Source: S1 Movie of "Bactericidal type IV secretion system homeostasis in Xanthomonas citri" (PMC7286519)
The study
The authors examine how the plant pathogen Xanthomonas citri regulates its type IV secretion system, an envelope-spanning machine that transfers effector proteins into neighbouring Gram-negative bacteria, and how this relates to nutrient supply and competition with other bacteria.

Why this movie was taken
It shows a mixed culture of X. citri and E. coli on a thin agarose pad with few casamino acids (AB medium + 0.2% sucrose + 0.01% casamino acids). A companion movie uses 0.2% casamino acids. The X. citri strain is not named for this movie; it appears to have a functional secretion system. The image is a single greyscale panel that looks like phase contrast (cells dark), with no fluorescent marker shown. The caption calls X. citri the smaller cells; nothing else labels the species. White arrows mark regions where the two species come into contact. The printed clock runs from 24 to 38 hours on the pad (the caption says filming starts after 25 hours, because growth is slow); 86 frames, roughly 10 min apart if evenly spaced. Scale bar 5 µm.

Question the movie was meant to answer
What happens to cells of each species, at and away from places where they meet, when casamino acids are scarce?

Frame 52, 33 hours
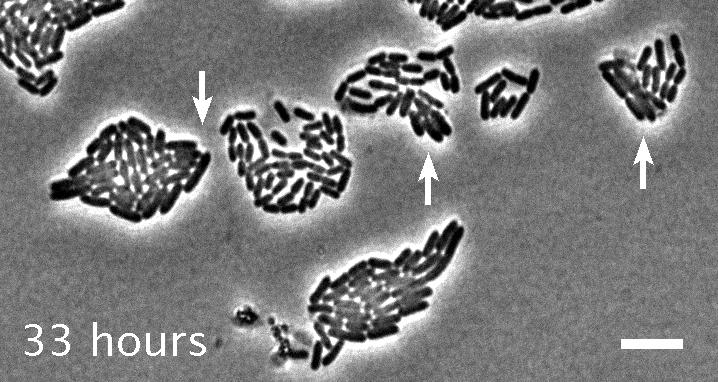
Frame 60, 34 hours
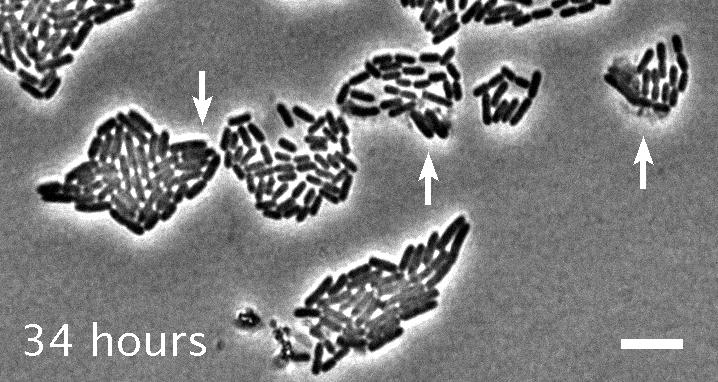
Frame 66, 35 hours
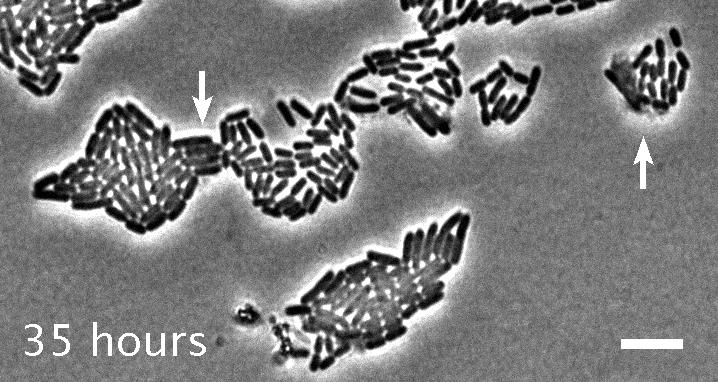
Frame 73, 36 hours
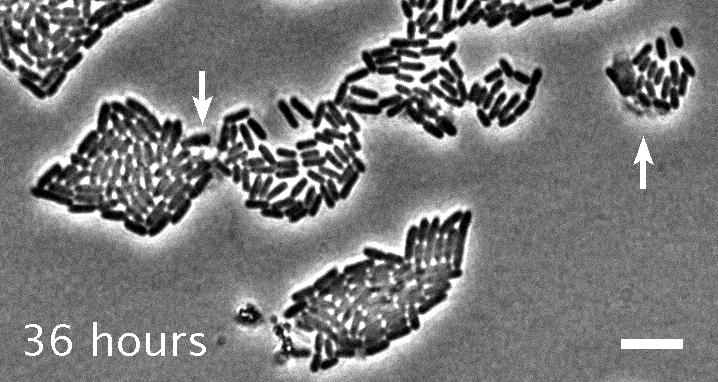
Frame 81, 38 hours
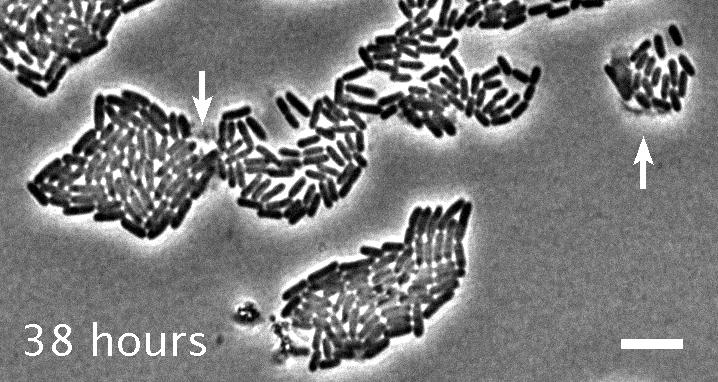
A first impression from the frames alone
Daughters of a victim die in sequence, the second without visible contact with X. citri. Seen: at about 34 h the raft's leading rod divides. The daughter touching X. citri is lost within a frame or two, and its sister, set back along the edge, greys and disappears soon after. A similar sequence follows in the bridging stack: the top rod is one long dark body in frame 71, only its raft-side part is dark in frame 73, and that remnant is a grey ghost by frame 76, although it ends short of the X. citri group. Untouched raft rods just behind survive. Inference: effector or wall damage received by the mother may be shared between daughters, so killing reaches one cell beyond the contact. Enzymes leaking from the burst sister, or a contact missed in projection, are alternatives. There are only two cases.

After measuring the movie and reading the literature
One dividing victim loses both daughters in sequence
In one of three clear pairs, an E. coli cell that met Xanthomonas citri while dividing lost both halves one after the other, the second with no visible attacker touching it; in the other two pairs the untouched sister survived its twin's death for over two hours.

First, what failed: the shared-damage idea needs proof that the halves were still joined, and the movie cannot give it. The neck just before the first burst looks the same in the pair whose sister died and in one whose sister lived (45 against 48; 0.28 against 0.24 µm). The untouched sister died promptly in 1 of 3 clear pairs, or 1 of 4 with a probable one.

When X. citri touches E. coli, the touched cell often bursts. The first reader proposed that death can pass to an untouched sister and gave two cases. One is real. A long rod at the front of the left raft begins to pinch at frames 58-59 while its front end closes on X. citri. At 61 the front half is a ghost and the rear half is still black (26; background 113). At 62-63 the rear half is grey, and by 64 it is gone. Its nearest visible X. citri is 2.1-2.4 µm away in 59-61. Raft rods that were not its sisters, and lay nearer the attackers, stay intact to about frame 70, which argues against a general leak of lytic enzymes.

The second case is best read as one touched cell dying in stages: no constriction in 68-72, contact at 71-72, tip lost at 73, then one ghost.

Sister death is not a rule. At the second arrow a rod constricted from about frame 28; the touched daughter burst at 40, and its sister lasted 16 more frames. In the rich-medium movie the touched daughter greyed at 44; its sister lasted to 58, lysing at 59 only once X. citri reached it. In a probable further pair the mother was already in contact before dividing, and one sister still survived, which counts against damage passing simply through the mother.

What sets case 1 apart is that constriction was recent and still changing (neck 24, 35, 45 in frames 58-60), whereas it had been level for five frames at the second arrow. One event cannot show that this matters. Sharing of a hit, tearing of a linked pole, a missed contact and coincidence all remain open. A peptidoglycan-attacking effector makes the first plausible: X. citri lacking immunity to its own enzyme often becomes leaky while dividing (PMC10933484).

The source paper reports only that many E. coli lyse on contact, and the figures opened plot no daughters. I found no print report of the pattern; the 2015 founding paper could not be checked. The lead is narrow: score many pairs by septum state at first contact, with a secretion mutant.

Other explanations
1. Mechanical: the first burst tears or weakens the sister's new pole, without effector sharing (about 25%). For: delay of 1-2 frames after a recent constriction. Against: the lower half is fully dark at 61. Not separable from the best explanation here.
2. Contact missed, or a thin or out-of-plane attacker (about 15%). For: single focal plane, 10 min sampling. Against: open bright agar on the exposed side and >=2.1 µm to the nearest X. citri.
3. Coincidental death (about 12%). For: a small rod in the lower-left group greys by frame 44 beside debris, species and cause unresolved; n = 1. Against: no free-edge lysis seen in the large lower raft in 16 sampled frames; timing within 1-3 frames.
4. Enzymes leaking from the burst sister (about 8%). Against: non-sister rods beside the burst cell stay intact about 9 frames; sisters next to ghosts survive 14-16 frames in two pairs.
5. Damage inherited by completed daughters as a general rule, the first reader's reading (about 5%). Against: two clear and one probable surviving sister; case 2 is not shown to be a pair.
Display or drift artefact: rejected.

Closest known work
Nearest, PMC10933484 (opened at passages): X. citri lacking the immunity protein for its lysozyme-like effector autolyse, and permeability onset was frequent in dividing cells. Same: peptidoglycan attack, vulnerability at division. Differs: self-intoxication in X. citri, not attack on E. coli. Left as new: one E. coli pair in which the untouched half of a recently constricted victim dies after the touched half.
PMC6759196 (opened at passages): Stenotrophomonas T4SS and X. citri; time-lapse lysis of touching E. coli, and mother and daughter divisions followed after delivery of a growth-slowing effector. Differs: no sister-by-sister lysis in the passages read.
PMC8262851 (opened at passages): Stenotrophomonas T4SS effectors; nothing on daughters or sisters found.
PMC7901873 and PMC8372035 (abstracts only): mutations in survivors of a T6SS toxin; single-cell beta-lactam lysis. Neither abstract mentions sister lysis.
Searches 22-24, 27-29, 33, 34, 39 found no report of the pattern. The original 2015 X. citri killing paper did not come up and was not checked.

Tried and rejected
Neck appearance as the deciding factor: did not separate case 1 from the S1 second-arrow surviving pair; S2 necks unusable because the traced path entered the adjacent rod. This also moved my by-eye septation time at the second arrow from frames 28-32 to constriction from 28 with a level neck from 34. Top rod as a sister pair: no constriction found, and it touched X. citri before lysis. Middle bridging rod (68-72): parts could not be followed through 71-72, not counted. S1 third arrow, lower-left rods: one lost at 60 while its neighbour persists to 63, but sisterhood is uncertain after rotation at 53-55, not counted. S2 left and right arrows: no pair resolvable by eye. Automated tracking jumped to neighbours when a target lysed, so those ends are read by eye. Contact cannot be measured below about 0.4 µm because of the phase halo.

